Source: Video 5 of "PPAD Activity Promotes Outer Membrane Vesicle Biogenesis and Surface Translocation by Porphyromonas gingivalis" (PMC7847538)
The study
The authors grow the oral anaerobe Porphyromonas gingivalis, strain 381, between a glass coverslip and soft agar and film it over days. They compare the parent strain with a mutant lacking the gene ppad, which encodes PPAD, a secreted enzyme that converts arginine to citrulline, to ask what PPAD does in surface-attached growth and surface migration.

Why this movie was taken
It records the deletion mutant (381 Δppad, labelled "Delta ppad") about 160 h into the experiment; a companion movie shows the parent strain at about 120 h. Single panel, phase contrast, 100x objective, at the agar-coverslip interface inside an anaerobic chamber. There is no fluorescent marker; grey levels are optical contrast only. Stated interval 15 ms, 29 frames/s, length 60 s. The printed clock, read as minutes and seconds, runs from 0 to about 52 s over the usable frames. A scale bar is at lower left; its length is not legible (10 µm in the related figure).

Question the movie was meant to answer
At this late time, do bacteria without PPAD move over seconds, and if so, how and where in the field?

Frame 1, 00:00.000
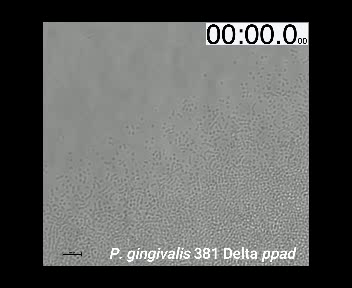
The mutant colony forms a graded front between glass and soft agar, from a packed interior out to bare surface. *P. gingivalis* is a short, anaerobic Gram-negative rod with no flagella. It lives on peptides, which its gingipain proteases cut from proteins. In other work, Arg-gingipains expose C-terminal arginines that PPAD, secreted by the same type IX system, converts to citrulline, and the cell's fimbriae and other surface proteins mediate adhesion. These cells lack PPAD, so their surface and secreted proteins should keep those arginines, which could alter how cells stick to each other and to the glass; in static biofilms of this strain, losing PPAD increased attachment and matrix [PMC6367333]. The movie asks whether the cells move over seconds, and whether any movement is individual, collective, or passive drift and Brownian jostling.

At about 160 h, the interior is a near-continuous layer of touching cells, with stronger phase texture deep inside that probably reflects tighter packing or stacking. Toward the edge the layer breaks into small groups, pairs, short rows and single cells separated by clear gaps. Many appear as dots, either coccoid cells or rods seen end-on. The loose margin suggests that cells have separated from the mass, by migration, displacement during growth, or fluid flow; one frame cannot say which, or whether any cell is moving now.

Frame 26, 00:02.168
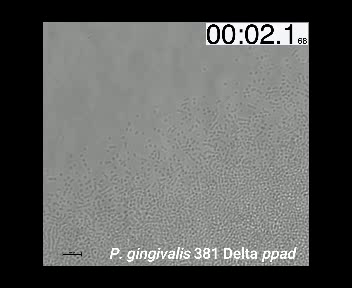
The cells at the loose margin are free enough to move over seconds, while those in the packed interior stay where they are, probably caged by neighbours, stuck to the glass, or both. Within about 2 s, small groups along the edge loosen and regroup. A long rod beside a gap swings from nearly upright to lying almost across its former axis while its middle shifts little, and an isolated cell just ahead of the front shifts by a few cell widths while a nearby cell moves less and in another direction. The interior pattern barely changes, and the switch from still to mobile cells is abrupt, falling within a few cell spacings along the edge of the packed layer.

These unequal displacements and the turning rod argue against uniform stage drift or one shared current. They show that many edge cells are not firmly stuck to the glass and probably sit in a thin fluid film under the agar. Brownian motion alone could move micrometre-sized cells this far in 2 s, so active motility is not established. Nor can loss of PPAD be credited with the loose attachment without the parent strain. The front itself has not clearly advanced.

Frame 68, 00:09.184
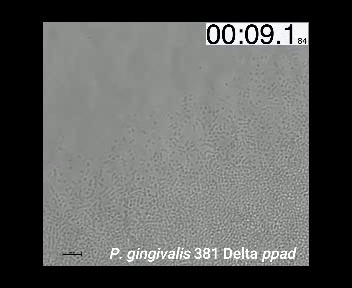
The loose margin keeps reshuffling for these 7 s, but it now looks like a mixture of free and held cells. Between the outer clusters and the packed layer, rods turn and change neighbours, a dense group near the edge loosens, and gaps open in some places and fill in others. Yet what appears to be the same lone cell ahead of the front stays within about a cell width of its spot. A short stack of parallel rods just inside the edge also keeps its arrangement, as does most of the interior.

A free cell this size would probably diffuse a few micrometres in 7 s, so the steady cells are probably adhering to the glass, perhaps by fimbriae, or pinned by the agar. This refines the earlier picture of a broadly unattached margin. The mobile cells show no shared heading and the front makes no clear net advance, which fits local jostling better than directed migration, though weak active movement cannot be excluded. Some cells fade or appear, possibly by leaving or entering focus, so not every change is sideways travel.

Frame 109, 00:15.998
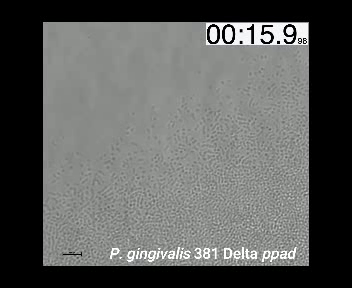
The mutant's margin goes on rearranging without spreading, while the packed interior keeps its pattern almost exactly. Cells just outside that layer are still crowded, at roughly two thirds of its density, yet they turn and swap neighbours. Mobility therefore does not simply fade with density; it drops sharply at the layer's edge, as expected if cells jam above a threshold or if the inner cells are also stuck down. Over these 7 s, small groups at the edge break up and re-form. In the gap behind the outlying cells, a long rod turns by tens of degrees to stand upright while its middle stays within about a cell width, so it probably pivots about a point of attachment. The short stack of parallel rods at the layer's edge persists, and a small row of cells in the sparse zone, including a closely spaced pair, barely moves, so crowding is not the only restraint. Adhesion to the glass or pinning by the agar probably holds that row.

The lone cell ahead of the front fades within a few seconds, then faint cells appear near its old spot. I would therefore soften my earlier reading that it was stuck: it may be bobbing in and out of focus in a fluid film, though compression can also hide such a faint cell. The lack of a shared heading still fits Brownian jostling best.

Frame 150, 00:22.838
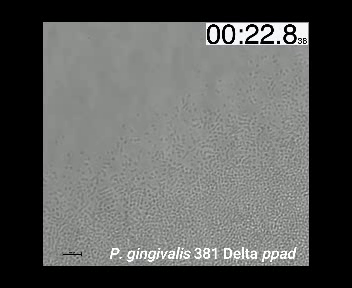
The mutant's marginal cells keep trading neighbours, and their contacts last only seconds, while contacts in the crowded layer last longer. In the sparse zone the long upright rod, with shorter cells beside it for the first few seconds, keeps pivoting: it passes through vertical and leans to the other side, turning by roughly 50° while its middle moves by less than its own length. The strip between this outlying group and the packed layer clears as it turns. A free rod would be expected to wander as well as turn, so this one is probably tethered to the glass at a point. Just behind the strip, a ladder of parallel rods survives all 7 s, probably because its neighbours leave no room to turn. Crowding cannot explain the closely spaced pair of cells at the outer edge of the group, which barely moves and is probably stuck to the glass.

In other Bacteroidetes, such as Flavobacterium, a type IX secretion motor powers gliding [PMC8986121], whereas *P. gingivalis* is described as non-motile [PMC5445135]. I see no sustained runs of that kind here, and the pivoting rod does not travel along its own axis, although most cells cannot be followed reliably at this resolution. The clearing strip could reflect sideways dispersal or cells leaving focus. Without a clear advance of the front, passive jostling with patchy adhesion remains the simplest reading.

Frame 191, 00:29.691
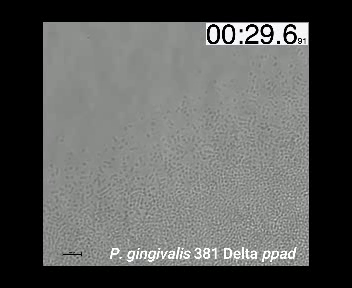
The mutant's margin stays in the same regime: cells exchange places locally without carrying the front forward. The strip that had cleared behind the outlying group partly refills within these 7 s, so that clearing was reversible and not the start of a lasting dispersal. In a cluster at the front, rods seen lengthwise give way to dots, probably because some tip end-on, which would mean the space under the agar is deep enough for rods to rotate vertically. Exchange of cells or a focus change could look similar.

The ladder of rods behind the strip remains recognisable, though its spacing shifts slightly, and the closely spaced outer pair again stays within about a cell width, which strengthens the case that it is held in place.

The lack of advance now spans about 30 s, but colony spreading driven by growth over hours would be too slow to detect here. It therefore argues against fast, directed migration, not against slow expansion.

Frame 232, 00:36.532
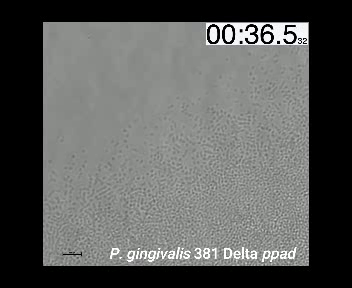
The mutant's margin stays in the same regime, with rods rearranging locally while the front holds its place, but the ladder of parallel rods now tells us more. It keeps its order for these 7 s even though the strip on its outward side is largely clear of cells in focus. I had credited its survival to crowding by neighbours. With one flank apparently open, crowding alone looks insufficient, so these rods are probably also stuck to the glass or to each other; unseen cells above the focal plane could still confine them.

In the outlying group beyond the strip, order is brief: cells gather into short rows that dissolve within a second or two, and several rods lie obliquely side by side by the end. Short rods crowded in a thin layer can align this way simply by colliding, without coordinated motility. The outermost pair remains in place beside them, again pointing to patchy adhesion. That some cells hold fast does not reveal which surface protein holds them, or whether PPAD matters.

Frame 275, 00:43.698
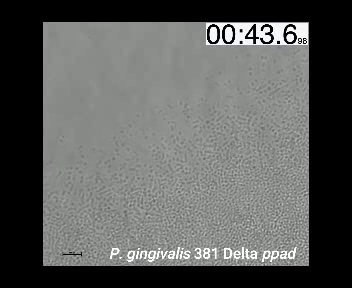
The mutant's loose cells keep exchanging places while the density gradient across the margin stays nearly the same, as expected if outward and inward steps roughly cancel. Near the front, some cells vanish from one spot and others appear a few cell widths away, with no shared heading, and the clear strip gains and loses scattered cells without filling.

In the outlying group, the oblique rods hold their alignment through these 7 s. Their common axis swings by about 10 to 15° and the order widens into a slanting band as further cells line up beside a long central rod. That rod stays close to its spot while its neighbours shift and are replaced, so it probably acts as a template: a rod that is held, or slow because it is long, leaves passing rods room to pack only along its flank. Order here can therefore outlast the second or two I had given it. Collision and confinement could sustain it, but weak side-to-side adhesion is also possible.

The ladder behind the strip tilts and bends slightly yet keeps its order, so its rods probably have some freedom on the glass while staying together. This favours cell-to-cell contact or confinement over rigid attachment of each rod.

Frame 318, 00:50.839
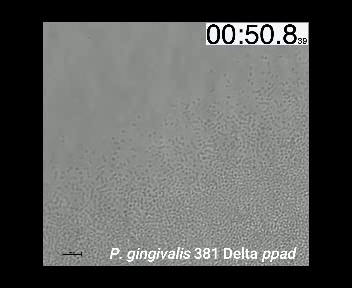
The mutant's loose cells keep forming side-by-side packing around a few cells that hardly move. The slanting band in the outlying group loosens a little as neighbours turn or tip end-on, but it does not break up: its long central rod keeps its place and direction through this interval, and other rods continue to lie along it. That gives the alignment a lifetime of at least 14 s, counted from the oblique rods of about 36 s. It fits collision and confinement around a slow or attached rod, perhaps with weak sticking. Beside this group the clear strip is at its emptiest at about 44 to 49 s, and the ladder behind it remains recognisable although its outline is less regular.

The outermost pair stays in place, and so does a cell in a short row near it, while neighbours come and go. Cells with room to move therefore remain still, which again suggests patchy attachment to the glass.

Over about 51 s, these PPAD-lacking cells do move, mainly at the margin, but they show no sustained runs, shared heading or clear advance of the front. Brownian jostling is the simplest reading, although weak active motility remains possible. Whether losing PPAD changed this behaviour requires the parent movie, bearing in mind its earlier time point.

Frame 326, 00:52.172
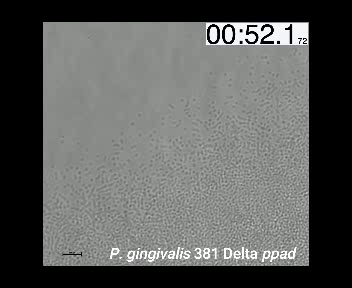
The mutant's margin stays in the same state: loose cells rearrange over about 1.3 s while the front holds its position. In the outlying group some rods lying side by side give way to dots and mixed orientations around the long slanting rod, and cells in the clear strip shift or leave focus. The outermost pair and a cell of the short row near it remain, which still fits patchy attachment. The ladder behind the strip is bent but still recognisable at the end, as is the packing of the layer it belongs to, so that order has lasted the whole movie.

Many cells sharpen together in the last fraction of a second, because the compressed video refreshes in steps. The interior's stillness is not a product of this, since the same cells sit in the same places each time the picture is freshly redrawn. The layer is therefore truly arrested on this time scale, by jamming, adhesion or both. Just outside it cells lose their arrangement within about a second. They spread by roughly a quarter of a cell spacing in that second, a size thermal motion can produce, and with no net heading. Confined Brownian jostling remains the simplest reading, with no evidence here of directed migration.

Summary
At about 160 h, *P. gingivalis* lacking PPAD forms two populations between glass and agar: an arrested, packed layer and a mobile rim of loose groups and singles. The layer keeps its pattern for 52 s, while the rim loses half of its arrangement in about 1 s. The switch falls within a few cell spacings. From 0 to 2 s, margin rods turn and small groups shift unequally, and this reshuffling continues to 52 s. One long rod, probably the same one, pivots from about 9 s to 29 s, turning well over 90° while its middle hardly moves. A strip behind an outlying group clears at about 16–23 s, partly refills, and part of it empties again at about 44–49 s. Slanting rods align from about 36 s and stay aligned to the end around a long central rod. A ladder of parallel rods at the layer's edge persists throughout. A few outer cells stay put, probably attached to the glass or pinned by agar. The front makes no clear advance. Confined Brownian motion with patchy adhesion is the simplest explanation; growth or active spreading over hours would be too slow to see.

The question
Yes, bacteria without PPAD move over seconds, so the movie answers "whether" and "where" clearly, but "how" only partly. Frames at 0, 9.184, 29.691, 43.698 and 52.172 s show changed positions and groupings at the margin, while the front and the interior stay nearly the same. Movement is local, with no sustained runs and no shared heading; a cell typically shifts about a quarter of a cell spacing in 1 s. Tracked rim cells spread slightly more slowly than free diffusion, though short tracks make that weak. The authors' caption calls the motion sub-diffusive and cell-driven. Restraint by neighbours and adhesion fits "sub-diffusive", but nothing in the movie separates cell-driven from thermal motion.

In the companion parent movie at about 120 h, nearly all cells keep their places, without a broad mobile rim: about 40% of the mutant's occupied area changes its pattern within 4 s, and almost none of the parent's. This is one field each at different ages, so PPAD cannot be credited. More mobile cells would also be unexpected, since losing PPAD increased attachment in static biofilms [PMC6367333].

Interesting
1. Mobility drops almost like a step at the edge of the packed layer, although the rim beside it still has about two thirds of the layer's density. Dense *E. coli* also become glassy as they crowd [PMC11238424], but attachment could do the same. I am fairly sure of the step, unsure of its cause. Plot displacement against local density in uncompressed video, with killed cells as the passive baseline.

2. A closely spaced outer pair and a few other cells stay put while neighbours move, and a long rod pivots in place, so attachment may differ between cells and may be a single point. I am fairly sure they are held, unsure by what; a fixed speck could be debris. Compare fimbrial mutants on coated and uncoated glass, with gentle flow to test attachment.

3. Passing rods line up for many seconds beside a long rod that hardly moves. This could mean confinement beside a fixed template or weak side-to-side adhesion. I have moderate confidence in the alignment, low in its cause. Image in three dimensions, vary agar stiffness, and compare parent, mutant and complemented strains at the same age.

